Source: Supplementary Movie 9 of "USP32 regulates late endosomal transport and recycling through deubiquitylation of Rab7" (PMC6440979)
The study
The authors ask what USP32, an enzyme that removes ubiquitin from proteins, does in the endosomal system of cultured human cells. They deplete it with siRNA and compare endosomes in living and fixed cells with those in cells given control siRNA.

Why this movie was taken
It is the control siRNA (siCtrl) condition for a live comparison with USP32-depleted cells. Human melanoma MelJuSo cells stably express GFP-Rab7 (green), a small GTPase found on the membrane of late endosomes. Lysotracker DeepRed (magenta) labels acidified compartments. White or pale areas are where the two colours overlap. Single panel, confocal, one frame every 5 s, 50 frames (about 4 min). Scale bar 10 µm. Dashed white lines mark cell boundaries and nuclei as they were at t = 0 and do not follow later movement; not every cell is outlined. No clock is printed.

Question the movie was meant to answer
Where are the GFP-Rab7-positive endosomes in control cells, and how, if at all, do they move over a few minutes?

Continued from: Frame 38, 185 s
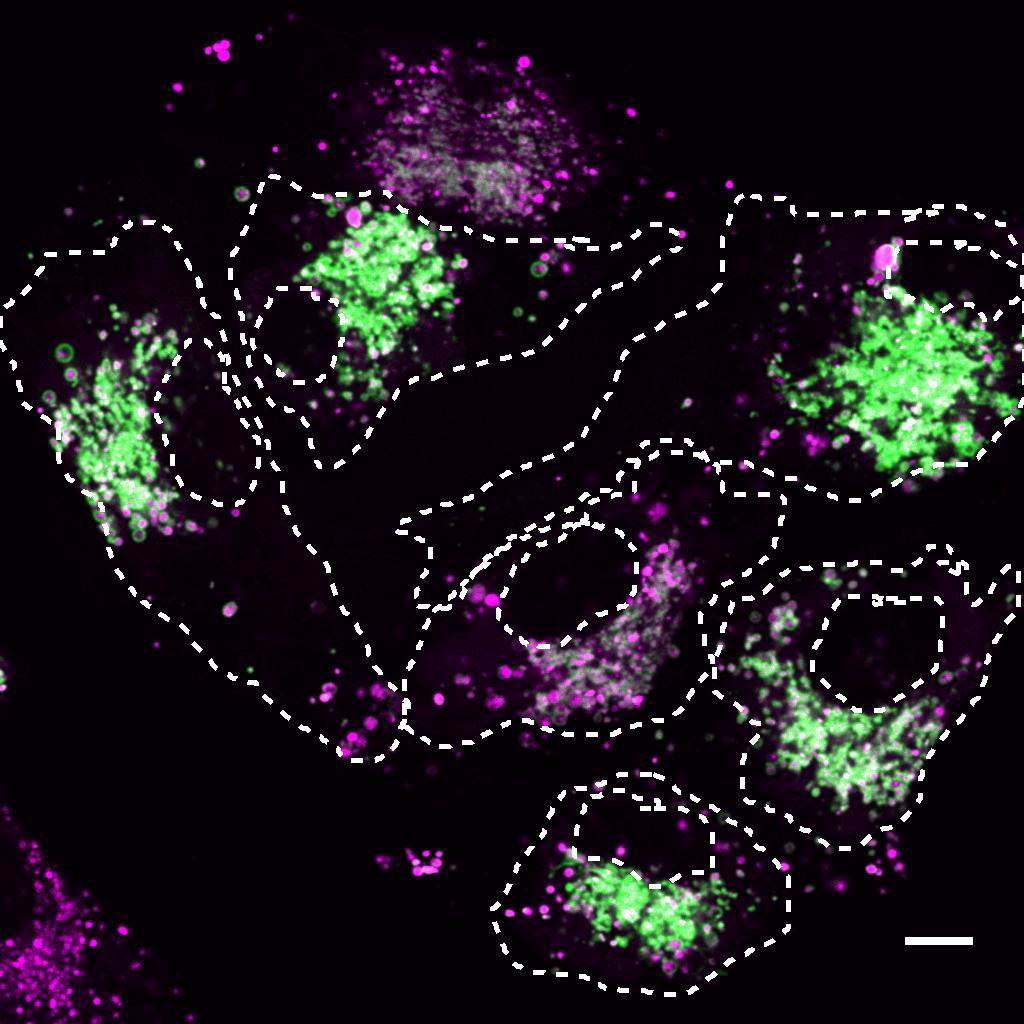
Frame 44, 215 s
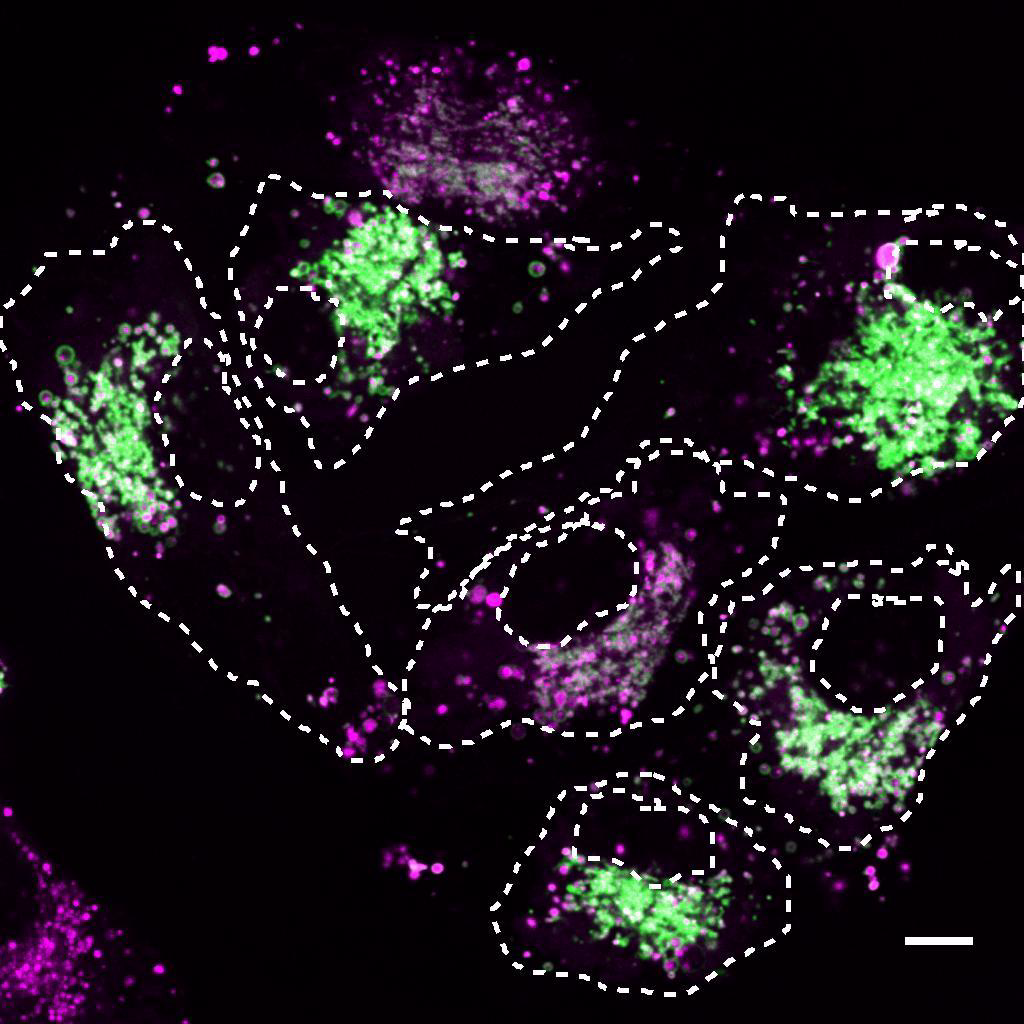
Late endosomes that had gathered beside the cupped nucleus now separate again. The rosette is still tight at about 195 s, then opens over the next 20 s into individual GFP-Rab7 rings spread across roughly 6-7 µm. Recovering distinct rings argues against fusion. Their contacts were probably brief tethers or shared track positions, though focal change could contribute.

The peripheral knot beside the lowest outlined cell keeps a compact core of touching vesicles, while from about 190 s a bright acidic vesicle lies 3-4 µm to one side; it may have left the knot or come into focus. Inside that cell, the row of acidic spots no longer reaches as far toward the margin, and its members lie closer to the cloud. In the cell at the field's edge, an acidic vesicle finishes an outward run at 190 s and then stops, so abrupt pauses are not peculiar to one vesicle.

The shuttling vesicle in the elongated cell ends about 3 µm nearer its cloud, mainly by two hops of nearly 2 µm, just after 185 s and just before 215 s, with little net progress between them. It still has not joined the cloud. The perinuclear clouds hold their places, so reversible contacts at their edges coexist with stable retention of the bulk.

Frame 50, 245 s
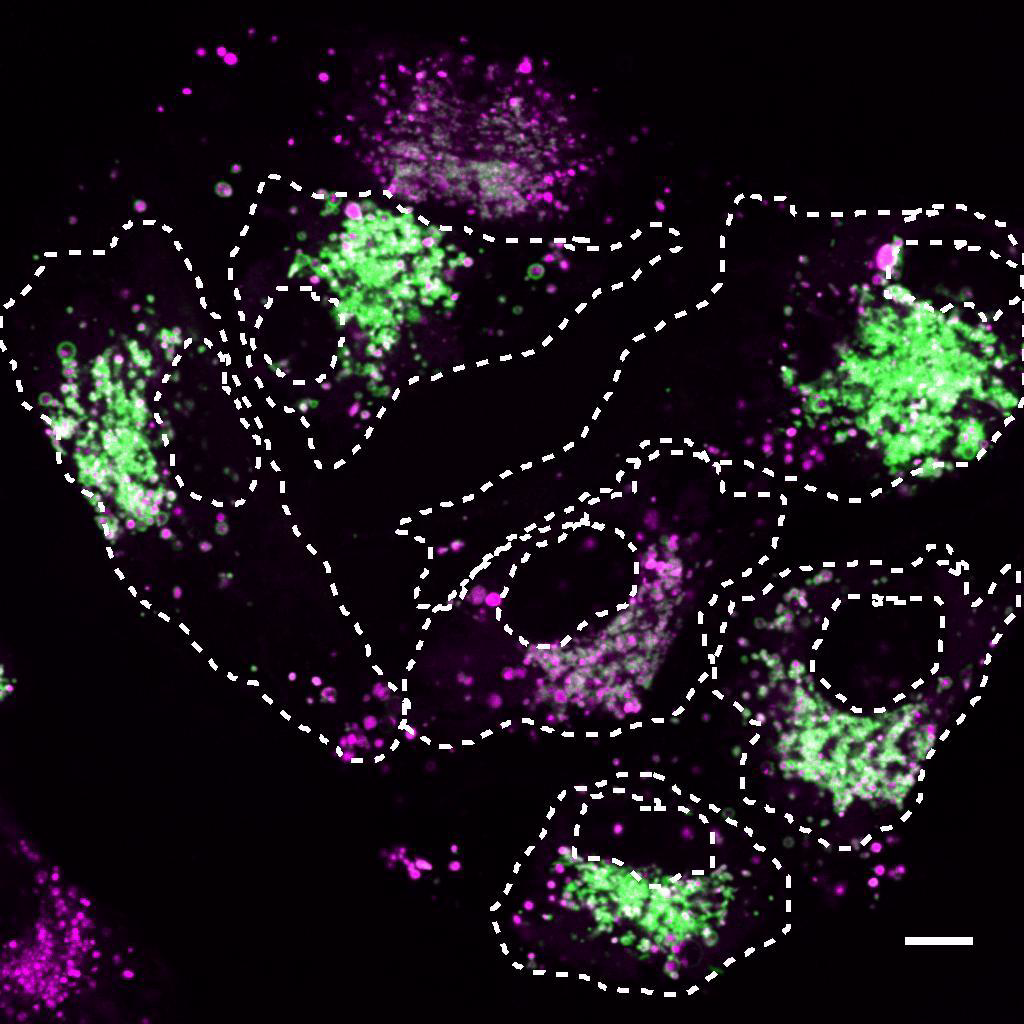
Late endosomes stay in compact juxtanuclear clouds to the end of the movie, yet several outlying vesicles now move outward. In the elongated cell, one vesicle carrying Rab7 and Lysotracker draws about 6 µm away from the cloud's lower edge after 220 s, and another leaves that edge and covers about 4 µm in the last 10 s. In the long thin arm beside the dim central cell, a vesicle with both signals nearly halts until 225 s, then runs about 13 µm toward the arm's end in 20 s. At 0.4-0.7 µm/s the faster runs look motor-driven, probably by kinesin. Vesicles at the cloud's edge are thus releasable, even though the bulk stays.

The shuttling vesicle fades at 220 s but can be followed, dim and nearly stationary, to about 240 s, still some 12 µm short of the cloud; it probably sank out of focus.

Beside the cupped nucleus, the GFP-Rab7 rings crowd together again near 225 s, then fewer large rings are resolved, with no sign of fusion. In the lowest outlined cell, an acidic vesicle creeps about 3 µm away from the cloud across the nuclear region, presumably above or below the nucleus. Stable clustering with bidirectional runs is the baseline for judging depletion.

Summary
Control melanoma cells keep most Rab7-positive late endosomes in compact clouds beside the nucleus from 0 to 245 s. From other work, Rab7 recruits dynein through RILP and kinesin through FYCO1 (PMC6331085), and in these cells the ER ligase RNF26 restrains vesicles in the cloud (PMC4930482). The clouds therefore probably reflect inward transport plus retention. None of these proteins is labelled here.

The movie shows retention coexisting with motion. In the elongated cell, one vesicle carrying Rab7 and Lysotracker ran about 9 µm inward by 20 s, wavered, moved about 4 µm outward between 85 and 95 s, then returned 4-5 µm by 110 s. Its speeds of 0.4-0.6 µm/s suggest motors. It then paused for over a minute, made two short inward hops between 185 and 215 s, and faded in place about 12 µm short of the cloud. Other vesicles ran outward: about 8 µm toward that cell's tip (135-155 s), about 10 µm in the cell at the field's edge (175-190 s), and about 13 µm along a thin arm (225-245 s). Two left the edge of the elongated cell's cloud after 220 s.

Endosomes beside the cupped nucleus gathered into a rosette from 140 s and separated by 215 s. Acidic vesicles in outlying cytoplasm also met and parted. The clouds changed texture and edges but did not disperse.

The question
Most GFP-Rab7 endosomes occupy juxtanuclear clouds, with few in outlying cytoplasm; this is clear at 0, 45, 125, 185 and 245 s. Over about four minutes, the clouds stay in place while vesicles at their edges shuffle. Longer runs involve few vesicles and go both ways, best seen at 0-20 s, 85-110 s and 225-245 s.

The movie answers clearly where the endosomes are and that they move, but only partly how. Dense clouds and 5 s sampling hide individual paths, vesicles leave focus, and entry into a cloud was never followed, although departure from an edge was. The outward runs picked out here are examples, not a count, so net flux, the motors used and any role for USP32 cannot be judged from this control alone.

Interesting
First, rings beside the cupped nucleus clustered and separated (140-215 s). This could mean brief tethering without fusion. I am moderately sure of the separation but unsure of the cause, because focus may contribute. Fast volumetric imaging with HOPS or PLEKHM1 depletion and a content-mixing assay would test it.

Second, the elongated cell's vesicle reversed repeatedly, with pauses longer than its runs. It may carry dynein and kinesin together. I am confident of the reversals, less so of the mechanism, and this is one vesicle. Tracking many vesicles faster, with labelled microtubules and inhibition of each motor, would test it.

Third, some outlying vesicles are strongly acidic with little detectable Rab7, including the group that remains in the elongated cell's tip (0-245 s). They may be lysosomes that have handed over from Rab7 to Arl8b; in other work Arl8b and SKIP remove Rab7 from endosomes bound for the periphery (PMC7073467). I am fairly sure of the pattern, but reporter level and display contrast affect it. Endogenous Rab7, LAMP1 and Arl8b staining plus ratiometric pH measurement would test it.

